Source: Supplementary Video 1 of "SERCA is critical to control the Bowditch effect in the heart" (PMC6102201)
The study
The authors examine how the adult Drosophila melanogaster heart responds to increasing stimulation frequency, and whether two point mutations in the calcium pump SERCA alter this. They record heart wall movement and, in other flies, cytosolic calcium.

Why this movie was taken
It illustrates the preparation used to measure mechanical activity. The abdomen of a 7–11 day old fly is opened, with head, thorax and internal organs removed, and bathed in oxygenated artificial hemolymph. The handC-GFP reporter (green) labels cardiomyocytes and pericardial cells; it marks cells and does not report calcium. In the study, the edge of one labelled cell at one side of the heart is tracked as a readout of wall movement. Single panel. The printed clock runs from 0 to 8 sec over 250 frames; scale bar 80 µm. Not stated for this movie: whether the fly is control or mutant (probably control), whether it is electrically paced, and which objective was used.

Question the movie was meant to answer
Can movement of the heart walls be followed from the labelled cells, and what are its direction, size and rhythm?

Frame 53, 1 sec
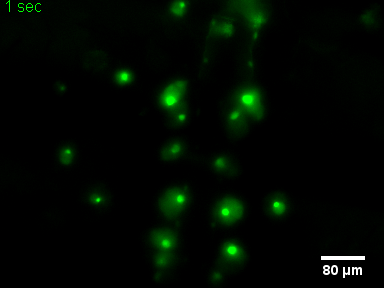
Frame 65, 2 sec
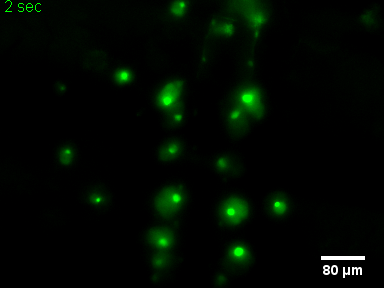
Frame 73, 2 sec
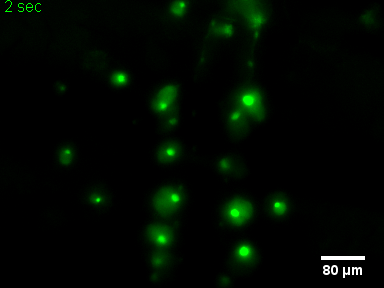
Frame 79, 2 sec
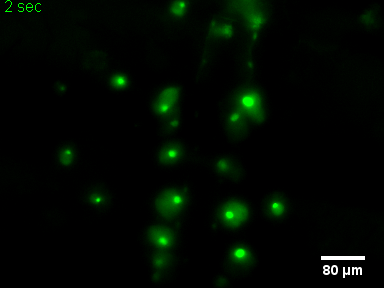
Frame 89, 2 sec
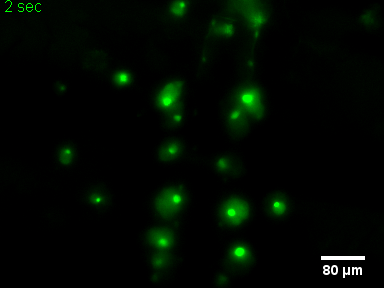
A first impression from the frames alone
One-off lengthwise shortening with widening and no squeeze. Seen: with the widest-moving pair already at resting width, this row converges from both ends. Near cells slide about 10 µm away from the wall lines, while the far cell moves about 6 µm toward them (frames 72-73) and starts back by frame 79. The tube widens instead of narrowing. In the other extra openings (about frames 31, 121, 157, 197, 242) the far cell does not make this clear move toward the lines. There the opposite row's far cells also sit about 7-9 µm farther from the lines, which they do not at frame 72. Background does not explain this. Inference: a separate longitudinal muscle twitch, or an excitation that failed to trigger the local circular squeeze but acted on neighbouring segments. Known: adult fly hearts have a ventral longitudinal muscle layer.

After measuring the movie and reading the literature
Fly heart once shortened lengthwise without squeezing
In one beating fly heart, one row of cells drew together lengthwise by about 7% in all six cycles seen, five times along with a squeeze of the tube and once without any squeeze.

The fly heart is a tube that pumps by squeezing round its girth. The first reader saw one row of cells draw together lengthwise at frames 65-79 while the tube widened without squeezing, and called it one-off. What cannot be tested here comes first: the movie is one heart for 8 seconds, the GFP marks cells and not muscle activity, and there was one squeeze-free event.

The movement is real. With every nucleus tracked, the left row shortens 20 µm of 260 from frame 64 to 77, its near end moving 16 µm one way and its far cell about 8 µm the other, with noise near 0.1 µm. All four tube widths rise without a dip, and neither the wall lines nor the lowest cells squeeze. Distant cells and body wall are nearly still.

It is not one-off. The row shortens 6.7-7.7% in six of six openings, across all three neighbouring intervals. A squeeze accompanies the onset in five; at frame 64 there is none. An isolated squeeze near frame 50 gives no net shortening, although one interval shortened 4 µm while the others stretched. So in this heart the two movements usually go together and came apart once each way.

This explains the far cell. Normally both rows are carried away from the wall lines as the squeeze begins, hiding its inward move; without the squeeze that shift comes late, at frames 71-77. The contrast in the opposite row is largely this delay.

I infer a lengthwise contractile element, most likely the known ventral longitudinal muscle, active when the circular layer failed after an early beat. Several results weaken this. The squeeze-free shortening was slower and longer than the others, only one row shortens, the far interval usually starts late, as passive compression might, and a body-wall cell moved outward most at this event. A body-wall or alary pull is the main rival. Against it, the lateral cell follows the heart by 2-3 frames in six of six cycles, and the far cell moves opposite to the near one. Tilt is present at two cells but too small. Shortening showed no relation to squeeze depth, but six cycles cannot prove independence.

The source paper measures lateral movement of one cell along a line and does not mention this; the viewed supplement pages do not show it. The nearest opened paper shows lengthwise shape change of single valve cells with the beat. Reviews leave the longitudinal layer's adult function open. My search covered open titles and abstracts only.

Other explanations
1. Body-wall or alary muscle pulling the near-left corner, the row being compressed passively (25%). For: M0 moves 11-13 µm in 6 of 6 cycles; L3-L4 usually lags; S1 moves outward at frame 70; one-sided. Against: M0 follows L1 by 2-3 frames in 6 of 6, so it looks dragged, not leading; at frame 64 L4 moves opposite to L1, which one corner pull cannot give; dim wall moves under 1 µm. Two separate pulls are not excluded.

2. Unseen neighbouring heart segment filling or dragging this one (12%). For: the late fast widening with downward shift, frames 71-76, may come from it. Against: shortening starts at 64, before it; no squeeze in wall lines or lowest cells. Segments outside the field are untested.

3. Tilt or depth change (5%). For: L1 dims and L2 brightens in every opening, so depth motion is real. Against: 7% needs about 21 degrees, roughly 95 µm of depth over the row, yet L3 and L4 stay sharp; L3-L4 alone shortens 6-9%.

4. Tracking or file artefact (<2%). 5. Missed small local squeeze (<3%).

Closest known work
Nearest: PMC11925464 (opened at passages): valve cells elongate and shorten along the heart axis with the beat. Same: lengthwise deformation tied to the beat. Differs: single valve cells, and not separated from the squeeze. Left as new: a 260 µm row shortening about 7% in 6 of 6 cycles, once without the squeeze.
PMC10822924 (opened at passages): ventral longitudinal and alary muscles, and early reports of no consistent link between alary contraction and heart rate. Anatomy and review; no beat-by-beat shortening in those passages.
PMC10744189 (opened at passages): the ventral longitudinal muscles are thought to be modified skeletal muscle; their need in adult heart function is left to be defined.
PMC5044875 (opened at passages): origin of that layer.
PMC2944847 (opening only): mosquito abdominal contractions as a pump beside the heart; body wall, another species.
Ten searches of open titles and abstracts found no report of lengthwise shortening apart from the squeeze; older insect physiology papers are outside that search, so absence is weakly tested.

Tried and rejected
One-off shortening: rejected, 6 of 6. Drift: rejected. Hidden squeeze at 60-74: none in four pairs, wall lines or lowest cells. Tilt as main cause: rejected. Reversed wave direction for paired beats: not supported, far pairs narrow 1-2 frames before near pairs in both squeezes of a pair where detectable. Corner pull with passive compression: weakened, not rejected. Identical time course in all cycles: rejected. Shortening proportional to squeeze depth: no relation found, but n = 5-6. Background phase correlation in a check failed from a software error and was replaced by gradient registration. Right-row total length drifts and R4 shortens toward R3 by up to 3% in some cycles, so only the lack of a comparable shortening is used. Many nuclei are saturated, so sub-micron values are soft.

